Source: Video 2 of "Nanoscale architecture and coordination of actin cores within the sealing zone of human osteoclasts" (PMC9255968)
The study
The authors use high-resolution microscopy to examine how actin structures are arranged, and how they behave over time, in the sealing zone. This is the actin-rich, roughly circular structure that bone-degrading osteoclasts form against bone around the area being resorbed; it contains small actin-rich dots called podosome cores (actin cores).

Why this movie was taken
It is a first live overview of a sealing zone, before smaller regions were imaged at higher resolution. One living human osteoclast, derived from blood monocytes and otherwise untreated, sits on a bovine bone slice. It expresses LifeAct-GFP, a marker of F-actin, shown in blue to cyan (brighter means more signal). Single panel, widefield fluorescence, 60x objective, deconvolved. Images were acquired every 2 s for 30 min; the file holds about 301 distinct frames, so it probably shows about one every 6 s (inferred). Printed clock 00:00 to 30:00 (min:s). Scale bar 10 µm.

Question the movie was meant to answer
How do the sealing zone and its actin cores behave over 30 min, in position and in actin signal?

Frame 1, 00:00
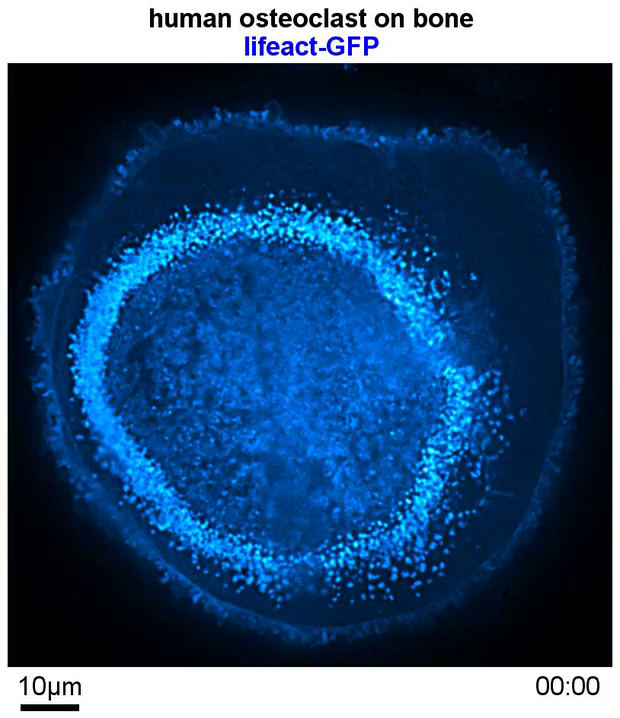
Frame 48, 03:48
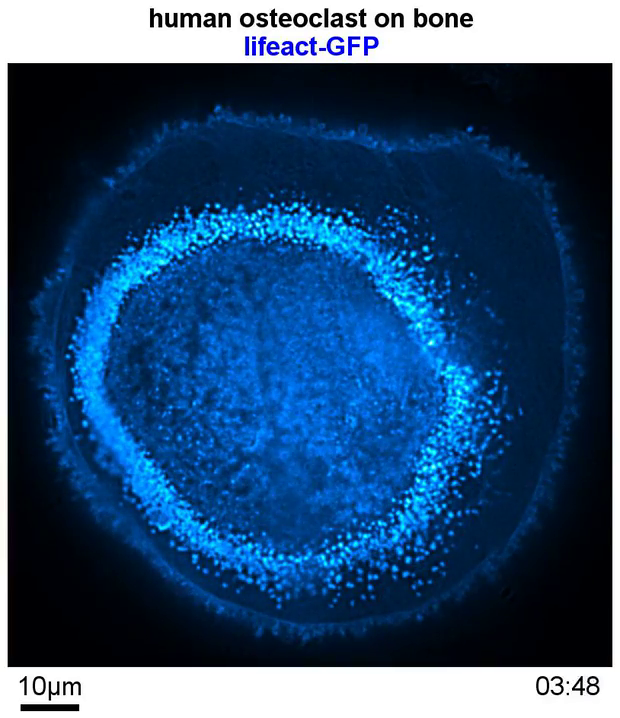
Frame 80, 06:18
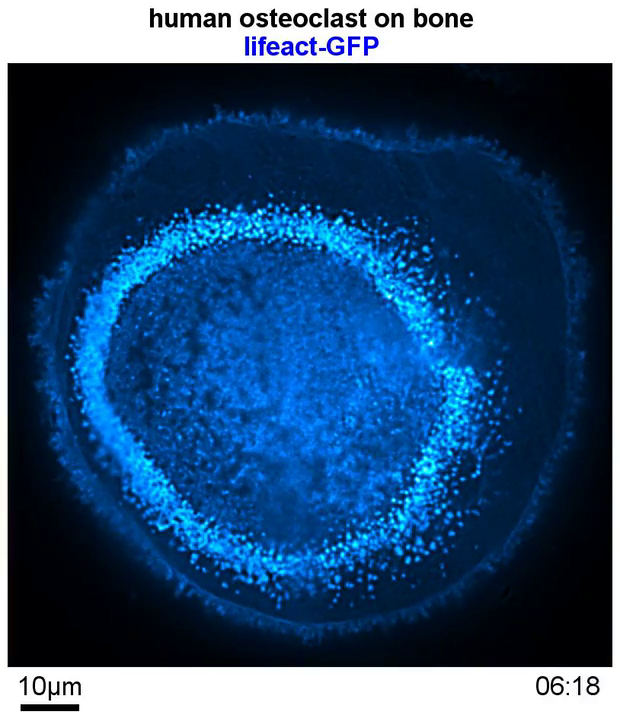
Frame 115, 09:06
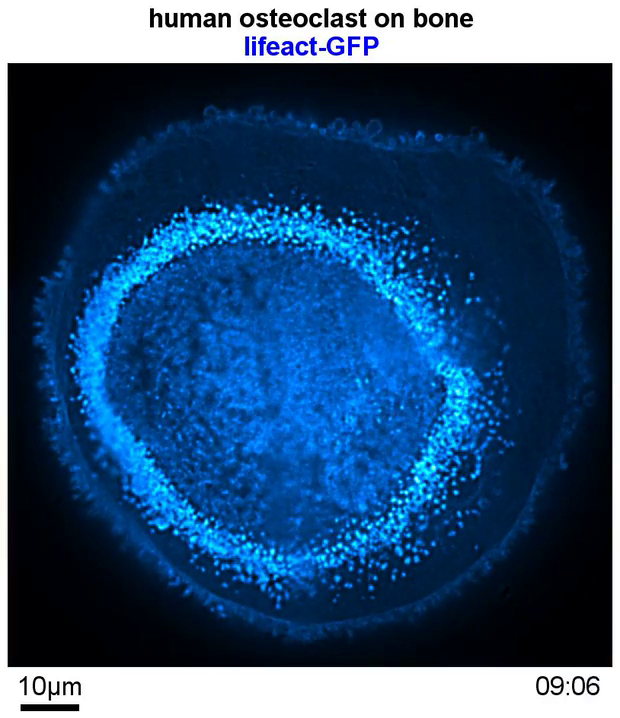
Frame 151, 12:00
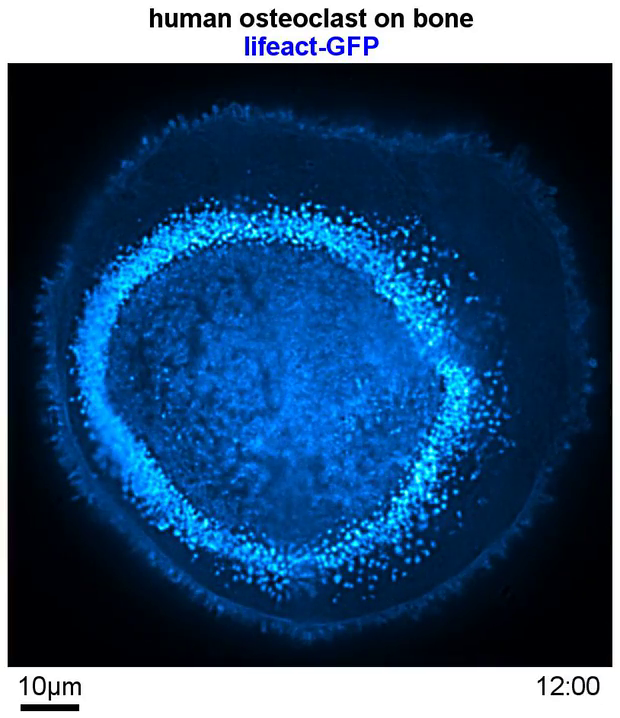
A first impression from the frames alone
The belt moves inward although its long-lived cores stand still. Seen and measured in the notes: this flank shifts inward by about 1.3-1.4 µm, mostly before 21 min, while long-lived cores there do not move inward. Outer cores vanish, inner ones appear, and the margin beyond draws in by about 2 µm. The upper and packed flanks stay put. Inference: the seal can move by radially biased core birth and loss, possibly cued by the retracting margin, without sliding its adhesions. What sets the direction is unexplained.

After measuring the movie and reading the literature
Bone seal creeps inward while its adhesions stay
In one bone-dissolving cell, one side of the ring that seals it to the bone crept inward by about one to three and a half micrometres in half an hour, because actin dots faded on its outer side and others brightened or appeared on its inner side, while the dots that could be followed stayed almost where they were.

This rests on one cell, without a bone reference, time-lapse z-stack or second long movie.

An osteoclast dissolves bone inside a ring of actin-rich adhesions, the sealing zone. The source paper describes its cores here as stable for 30 min. The first reader's observation holds: cores stay in place, yet one side of the ring does not.

I unwrapped the ring around its centre and measured its edges each minute. In all 8 sectors from lower right to lower left the belt moved inward, by 1.25-3.64 µm. The other 10 sectors changed by at most 0.67 µm, the upper right outward. The shift is larger than the reader stated and continues after 21 min.

The 353 cores tracked for at least 10 min in the moving arc were displaced by -0.020 ± 0.017 µm. Sliding the same movie artificially by 0.050 µm/min gave 0.047; the untouched movie gave 0.002. Some subsets did drift inward by about 0.1 µm, far less than the belt. Actin signal on the inner side rose from 65 to 109 and on the outer side fell from 88 to 65, with little change in the static arc. Bright-core counts mostly agree, but one inner bin fell and counting every spot showed little inner gain. I cannot tell a new core from a dim one that brightened.

The main worry is focus: the moving flank lost 10-18% of its fine detail, against 3-5% elsewhere. Blurring the image that much does not move signal between zones, and 227 disappearing outer cores faded with almost no widening. A true focus change over a sloped wall could still alter the distances.

The cause is untested. The lower margin retracts and the top advances, so I infer that the cell is slowly shifting upward. The margin as cue is not supported: at lower left it retracts about 2 µm with little belt movement, and elsewhere the belt runs ahead. Outer loss seemed to come before inner gain, but without a control.

Figure 3A plots the shift: late colours lie inside and early ones outside along the lower arc, while the enlargement and kymograph sample the upper arc. Outward, faster treadmilling is known on glass, and slow displacement of sealing zones on bone at 2-4 µm/h is known. What is left as new is modest: inward movement on bone with single cores followed. Bone-registered 3D imaging of several resorbing cells would decide it.

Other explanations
1) Sliding of cores: real rate 0.00 against a recovered control of -0.047 µm/min. For: up to about 0.1 µm inward in some subsets. Caveat: long tracks select still cores, and short-lived cores in the packed belt may be mislinked. About 4% as main cause.
2) Focus or tilt change, bringing the inner pit wall into focus and losing the outer surface. For: fine detail falls 10-18% in the moving flank against 3-5%; outer core width at 0-60° rises slightly, 0.79 to 0.82 µm. Against: blurring frame 1 to that level leaves zone means unchanged and heavy blur gives 68, not 109; 227 dying outer cores lose amplitude (84 to 49) at nearly constant width (0.88 to 0.91 µm). The blur test is lateral, not 3D, and deconvolution can redistribute signal. Main cause about 12%; contributor to the exact micrometres about 30%.
3) Drift, display or bleaching: drift 0.2 µm, sideways; opposite arcs differ. About 1%.
4) Brightening of pre-existing dim cores rather than birth, and dimming rather than loss: cannot be separated here; about 40% as contributor. It changes 'birth' to 'growth'.

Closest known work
Nearest: PMC3230604 (opened, passages): sealing-zone-like rings on glass expand OUTWARD by a 'treadmill-like process', new podosomes at the periphery, inner ones lost, at 1-3 µm/min. Same: motion by biased podosome gain and loss. Differs: glass, outward, more than ten times faster.
PMC5482982 (opened, passages): osteoclasts move over bone while resorbing, sealing zone displaced without disassembly, 2.2 µm/h overall (2.1-3.8 across experiments), lagging part 'pulled or drawn along'. Same: bone, slow displacement; here 2.5-7 µm/h. Differs: frames 7-21 min apart; no single cores in the passages read.
PMC5979552 (opened, passages): review; trailing segments less stable; actin flow on bone still to be tested.
PMC3827903 (abstract only): crescent rings in trail formation.
PMC1779809 (opened; hits in references only): cites Destaing 2003, which was not opened.
PMC5550915 (abstract only): no consistent retrograde flow in the podosome belt.
Left as new: inward direction, on bone, with single cores followed, in one cell.

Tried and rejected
First polar maps were off-centre and included the white frame, discarded; checks stopped on script errors and were redone. Counting every spot tracked >=1 min gave weak inner net gain, with interior texture detected too; bright cores and fixed-zone intensity were used instead, a choice made after seeing the weak result. Margin as leader: inconsistent between sectors, not claimed. First Video 3 edge measurement used a wrong scale, redone in a check. Outer-before-inner order was demoted to a hint for lack of a static-arc control. Frame-wide correlation could be helped by fixed pattern, so it was replaced by tracking with a synthetic-slide control.

